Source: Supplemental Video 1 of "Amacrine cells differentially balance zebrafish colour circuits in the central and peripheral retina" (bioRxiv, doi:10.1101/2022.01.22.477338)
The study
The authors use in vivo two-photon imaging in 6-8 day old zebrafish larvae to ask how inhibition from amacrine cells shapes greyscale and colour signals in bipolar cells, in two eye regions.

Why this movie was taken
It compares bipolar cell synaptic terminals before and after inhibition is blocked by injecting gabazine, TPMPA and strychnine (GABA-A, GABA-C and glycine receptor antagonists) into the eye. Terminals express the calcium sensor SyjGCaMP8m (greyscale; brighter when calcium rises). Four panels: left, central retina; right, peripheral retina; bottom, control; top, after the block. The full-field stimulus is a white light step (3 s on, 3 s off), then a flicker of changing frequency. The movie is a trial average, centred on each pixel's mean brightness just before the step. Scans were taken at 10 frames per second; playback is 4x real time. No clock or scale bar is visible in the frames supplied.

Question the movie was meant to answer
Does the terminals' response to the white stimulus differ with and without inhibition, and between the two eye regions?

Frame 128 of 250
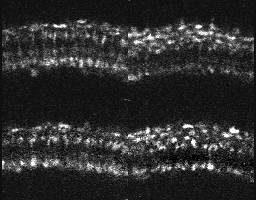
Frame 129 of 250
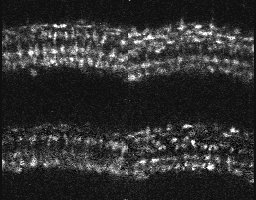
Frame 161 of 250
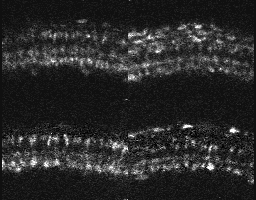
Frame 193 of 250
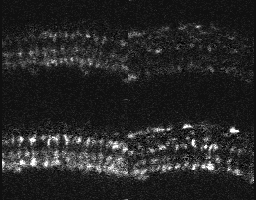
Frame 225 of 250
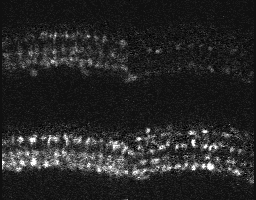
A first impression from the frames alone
A sparse set of peripheral OFF terminals stays high for nearly the whole flicker and drops abruptly near its presumed end. Frames: from about frame 136 to 221 a few outermost puncta stay bright while most terminals just inside them are dark. They fade slowly, then fall within one frame near 222. Control central margin shows no such row late in the flicker, and central ON terminals suppressed by flicker have already recovered by about frame 193. Inference: if the flicker ended at 222, these terminals still distinguished fast flicker from steady light after the ON readout had stopped doing so, for example by rectifying fast modulation into mean calcium. Notes 16-18 treat this row only as a middling level. A final light increase or a lower mean luminance during flicker could give the same drop.

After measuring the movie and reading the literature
Some dark-preferring terminals stay active through fast flicker
In one peripheral field of a larval zebrafish eye, nine of 34 sampled light-off nerve terminals keep raised calcium late into a ten-second flicker and drop as it stops, a response the source paper already plots as an example trace.

OFF bipolar terminals raise calcium in the dark. When a light flickers fast enough, most stop distinguishing it from steady light. The first reader noticed a few in the control peripheral retina that do not.

The observation holds. Of 34 OFF peaks in that panel, nine stay above a quarter of their range late in the flicker, against both the level before it and the level after it; seven of the 34 also show a clear drop at its end. Four outer patches stay near 0.7. They oscillate with the first cycles, merge into a plateau, sag from about frame 199 and fall at 221-224, over two to three frames rather than one. None of 17 central OFF peaks does this, nor any of 11-20 under other settings. Central ON terminals are back by about frame 200, peripheral ON only by about 220.

The inference is supported, though its mechanism is untested: there is no light log, fixed-frequency stimulus or paired block. The drawn stimulus puts the flicker's end at the drop and the same half-light on both sides. ON brightness before and after agrees within 1%, which argues against a lasting luminance step. A dimmer mean during flicker should lift OFF terminals generally; central ones do not rise and five of 34 peripheral ones fall below both baselines. My first count of 13 was too high, because many OFF terminals simply settle a little higher afterwards. The elevated terminals sit near their floor in half-light, so fast modulation can raise their calcium but barely lower it. That fits rectification, at an unknown site. Early cycles accelerate by about 2.9 Hz per second. Extrapolated, the fade starts near 23 Hz and flicker ends near 29 Hz.

After block, three of 37 peripheral OFF peaks still meet both baselines and drop. Inhibition may shape the response, but these panels cannot be paired.

The finding is not new. Figure 4A appears to be this field, and ROI 1 in Figure 4C appears to be one of these terminals, with the same plateau, sag and drop. Figure 5B's peripheral OFF mean carries a faint version. The text calls ROI 1 only 'largely achromatic Off'. The nearest earlier work, Rosa and colleagues, found rectifying terminals whose fastest OFF group is densest in the outermost layer. What remains is a possible centre-periphery difference, from one field each, and an upper frequency that needs fixed-frequency flicker with a light log.

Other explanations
(1) Luminance step at 222: about 2%; ON brightness matches before and after. For it: OFF levels are 0.06-0.13 of range higher afterwards, but that is a small rise, opposite to the drop, and absent from ON. (2) Lower mean light during flicker: about 8%. For it: ON terminals are below baseline mid-flicker (0.63-0.69). Against: central OFF do not rise (0 of 17), ON recovers by 200-220 while elevation continues, and 5 of 34 peripheral OFF fall below both baselines. The earlier figure of 13 of 34 overstated this. Not excluded without a light log. (3) Aliasing at 10 Hz: under 2%; it makes beats, not a 7 s offset. (4) Slow indicator alone: under 2%; the same terminals fall within 0.2-0.3 s. (5) Display, movement or saturation: under 1%; a published trace with overlaid repeats has the same shape. (6) Weaker ON-driven inhibition in flicker: possible contributor, about 15%. Elevation outlasts central ON recovery. In the blocked peripheral panel 3 of 37 still meet both baselines and drop, so inhibition is not strictly required for every such response; but elevation is rarer and never above 0.5 with the main picks. Whether the panels share a field is unresolved (detail correlation 0.30), so no paired test can be made.

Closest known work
Nearest: PMC4848346 (Rosa 2016; opened). In zebrafish, 0.2-25 Hz square-wave flicker evokes strongly rectifying terminal calcium; 30% of OFF terminals (Group 3) pass higher frequencies (cutoff 10 Hz) and are densest in layer 1, the outermost IPL; 4% of OFF-channel terminals are suppressed by contrast. Same: polarity, depth trend, rectification, minority share. Differs: authors call SyGCaMP2 not quantitative above 10 Hz, and the passages read give no centre-periphery comparison. Left as new: elevation apparently past 20 Hz, and 9 of 34 peripheral against 0 of 17 central in one field each. PMC4205119 (Baden 2014; opened): rectifying calcium with a DC component larger in small terminals; terminals here look large, not measured. PMC3314971 (Odermatt 2012; opened): nonlinear OFF terminals most sensitive to 5 Hz contrast. PMC7416113 (Zhou 2020; opened): frequency tuning varies across the eye, in ganglion cells. PMC7619013 (opened): published version of the source.

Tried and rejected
A chirp fit with onset fixed at frame 126 failed (R2 0.12); a free onset gave frames 120.5-121.75 and R2 0.81-0.91. Single-frame fall: rejected, 2-3 frames. Only the outermost row: softened, two weaker picks are deeper. Suppressed neighbours: cut from 13 to 5 of 34 after testing both baselines. 'Blocked panels are different fields': withdrawn, since image correlation leaves it unresolved. 'Level returns exactly': withdrawn for OFF terminals, kept for ON. Common spectral type: not found. Searches on flicker fusion and Nikolaev 2013 gave no directly usable paper.

